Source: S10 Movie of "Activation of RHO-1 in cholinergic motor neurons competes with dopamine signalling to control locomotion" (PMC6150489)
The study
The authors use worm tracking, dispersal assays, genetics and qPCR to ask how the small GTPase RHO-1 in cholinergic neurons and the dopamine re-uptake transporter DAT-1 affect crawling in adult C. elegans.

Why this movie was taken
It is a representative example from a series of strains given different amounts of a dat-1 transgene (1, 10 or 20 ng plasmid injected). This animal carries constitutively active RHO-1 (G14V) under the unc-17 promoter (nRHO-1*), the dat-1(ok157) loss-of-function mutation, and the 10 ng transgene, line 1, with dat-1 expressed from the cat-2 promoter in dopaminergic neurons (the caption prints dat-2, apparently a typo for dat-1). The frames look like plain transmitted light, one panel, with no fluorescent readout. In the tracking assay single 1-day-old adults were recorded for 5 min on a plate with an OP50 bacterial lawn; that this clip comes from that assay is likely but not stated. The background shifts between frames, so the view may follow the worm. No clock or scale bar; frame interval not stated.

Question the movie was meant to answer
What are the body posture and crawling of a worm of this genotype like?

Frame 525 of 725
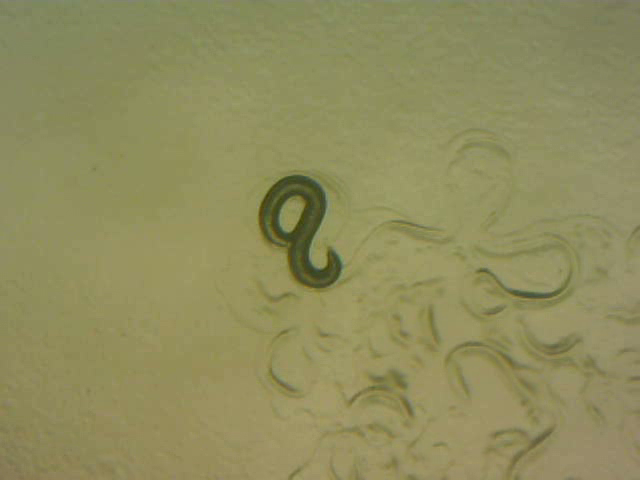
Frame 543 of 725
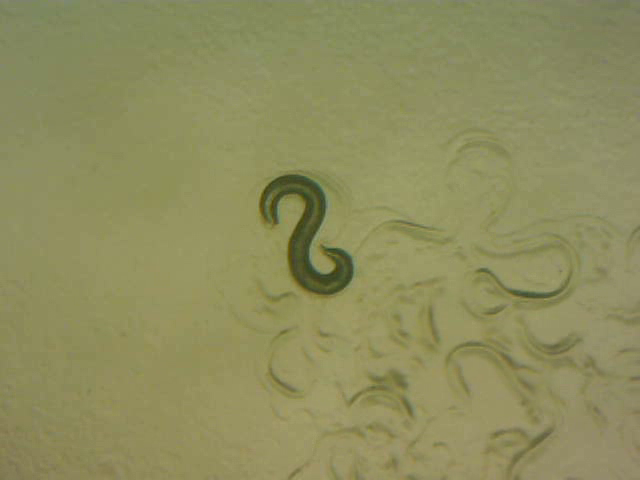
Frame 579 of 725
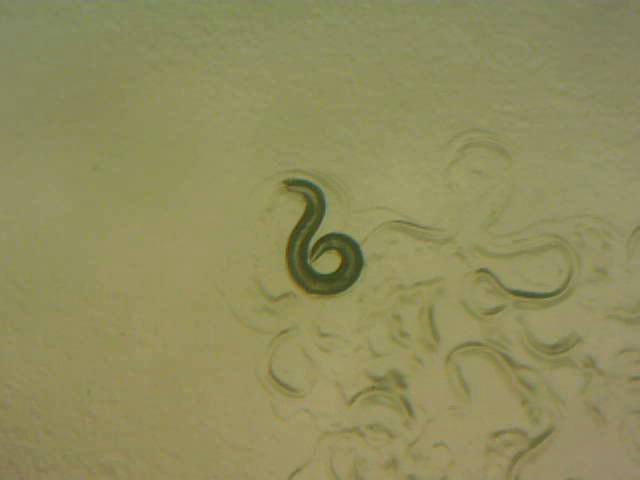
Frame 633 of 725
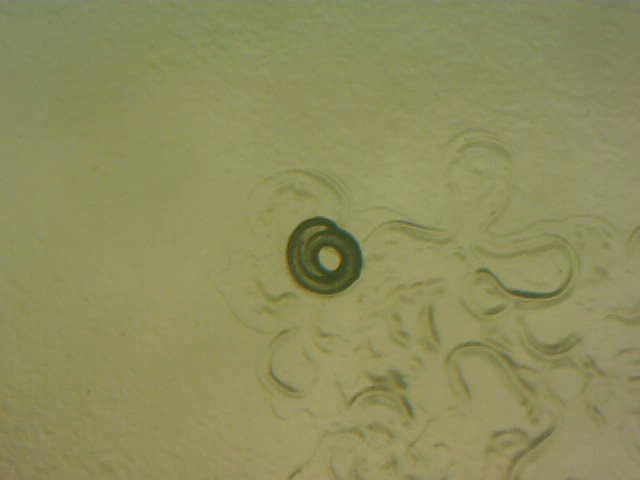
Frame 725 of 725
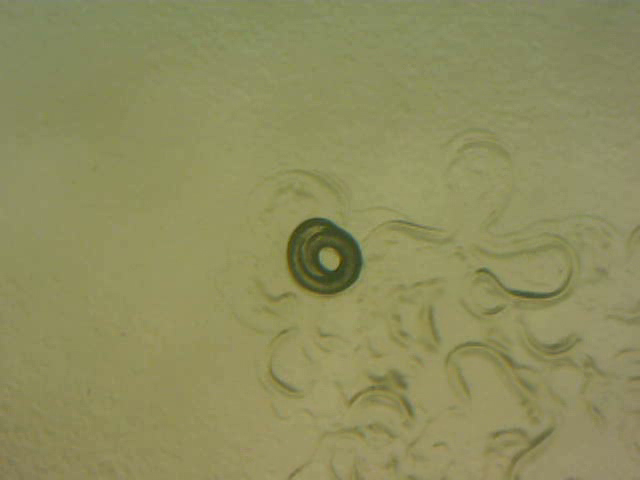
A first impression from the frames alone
The coil held longest is the one whose head is free to leave. Seen: in the forward-made spiral (166-187) the head is wound inside the coil, yet it crosses out by 207. In the final, reversal-made coil the tail is inside and the head lies on the outer face with open lawn beside it, yet the coil stays closed from about 633 to the end. Trapping of the head by its own body therefore cannot easily explain the lock. The notes offered self-contact as a cause; this geometry weakens that for the head, though surface-film adhesion and tail confinement remain. Inference: the lock is more likely a state of body-wall drive (tonic one-sided excitation) or a failure to restart forward waves. The movie ends during the coil, so its full duration is unknown.

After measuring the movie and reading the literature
A coiled worm stops but lifts its head
In one film, a mutant worm that backed into a tight coil with its head free on the outside held its body still for roughly three to five seconds until the film ended, yet clearly lifted its head once, so the head was not trapped; why the body stopped was not tested.

The tests that would settle why the coil stops (calcium in muscle or motor neurons, many timed exits, removal of the surface film) could not be run. What follows is one animal and one event.

The animal crawls forward, winds its head into a loop, crosses its own body and escapes, then backs up from about frame 340. Backing makes two more loops. In the first the tail crosses the body and comes out; in the second the tail stays inside and the head ends on the outer face. The first reader's geometry is right. The body then stops: motion over 16 frames falls from a movie median of 0.204 to about 0.03-0.06 of worm contrast, from about 623 to the end, with a fixed background and no repeated frames.

The title is not right. The head-inside loop stayed closed for 182-186 frames, the second loop 108-118, the final one 138 before the film ends. It is the stillest of 3 loops, not the longest closed one observed. A still head-outside coil appears in 0 of 5 other movies; the one other still coil, in the 20 ng line, has the head inside, and that animal stays closed for at least 398 frames. Sustained coils occur in 3 of 5, none in wild type or the 1 ng line.

The head can move. At 691-699 it rises from the outer turn and settles back; that region changes by 19.8 grey levels while the other coil regions stay within 3.0. A smaller lift at 657-659 fell below the criterion. So the head is not trapped in this coil, but it is quiet most of the time, and the central hole shrinks slowly, which leans towards maintained or rising tone.

The wild-type movie cycles every 72-76 frames. With usual crawling rates on food, the stillness is about 3-5 seconds (inference). Brief stops between backward and forward movement are known, and RIS activation freezes posture with tone kept. I favour a pause in an exaggerated posture at about 55%. Tonic one-sided drive is at 27%, since the film cannot separate it from a pause with tone. Tail confinement or adhesion of inner turns is at 15%; the same tail freed itself earlier, but the inner turns were not tested.

The paper's Fig 7 plots greater curvature and poorer dispersal with more dat-1, and Fig 1a shows coiled stills; coil duration and pausing were not found in the passages read. S4 Fig was not available. What is new is only the posture in which one stop occurred.

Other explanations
1. Tonic one-sided muscle drive, about 27%. For: nRHO-1* raises acetylcholine release and curvature (paper); the hole shrinks during the hold. Against: the same animal makes waves and bends of both signs before this. A pause with tone kept looks the same, so the film cannot separate them.
2. Tail or mid-body confinement, or surface-film adhesion between inner turns, about 15%. For: tail enclosed, turns touching. Against: the same tail crossed the body and emerged at 497-525; nRHO-1* head-inside coils cross and unwind. The head lift shows only that the head-to-body contact was not holding; the inner turns are untested.
3. Head trapped by its own body: <2%; contradicted for this one coil by its position and the lift.
4. Artefact (frozen video, stage motion): <1%.
The general rule 'head-free coils are held longest' is not supported: 0 of 5 other movies show it, in this movie the longest observed closure is head-inside, and in the 20 ng movie closure lasts at least 398 frames (335-733) with the head inside or crossing. The nRHO-1* interval of 414 frames (171-585) merges several loops and is not a single coil.

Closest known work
Nearest: PMC6736843 (opened), the RIS stop neuron: stimulation halts locomotion with posture and tone kept, and natural activity goes with slowing, brief stops and reversals. Same: a body held still near a change of direction. Differs: no RHO-1, no tail-first coil. What is left as new is only the posture: one stop inside a tail-inside coil in a RHO-1 worm.
PMC5030097 (opened): wild-type coils, omega and delta turns; notes coiling in various mutants. No exit time by enclosed end in the passages read.
PMC3046162 (opened): first loopy nRHO-1* (nzIs29) movies; only a movie caption matched the search words.
PMC4595081 (abstract only): posture and head detection in severe coilers; method.
PMC6150489 (source, opened): curvature, dispersal, coiled stills.

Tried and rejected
First hole mask gave false closures inside wild-type and 1 ng bodies; replaced by requiring the hole to be as bright as background, which gave none there and kept visible loops. The stillness measure finds the coil seen by eye and no run in wild type, but 53% of wild-type and 12% of 1 ng windows were dropped for stage motion, so absence there is weak. The genomic rescue movie came near the cut-off (5th percentile 0.066 against 0.06), so '1 of 5' depends on the threshold. The nRHO-1* and rescue movies were decoded only to frames 711 and 719 of about 900. Frozen frames and stage shift rejected. 'Head-outside coils last longer' failed on closure times. My first wording, that the worm 'keeps nodding', was too strong and is withdrawn: one clear lift and one small one.

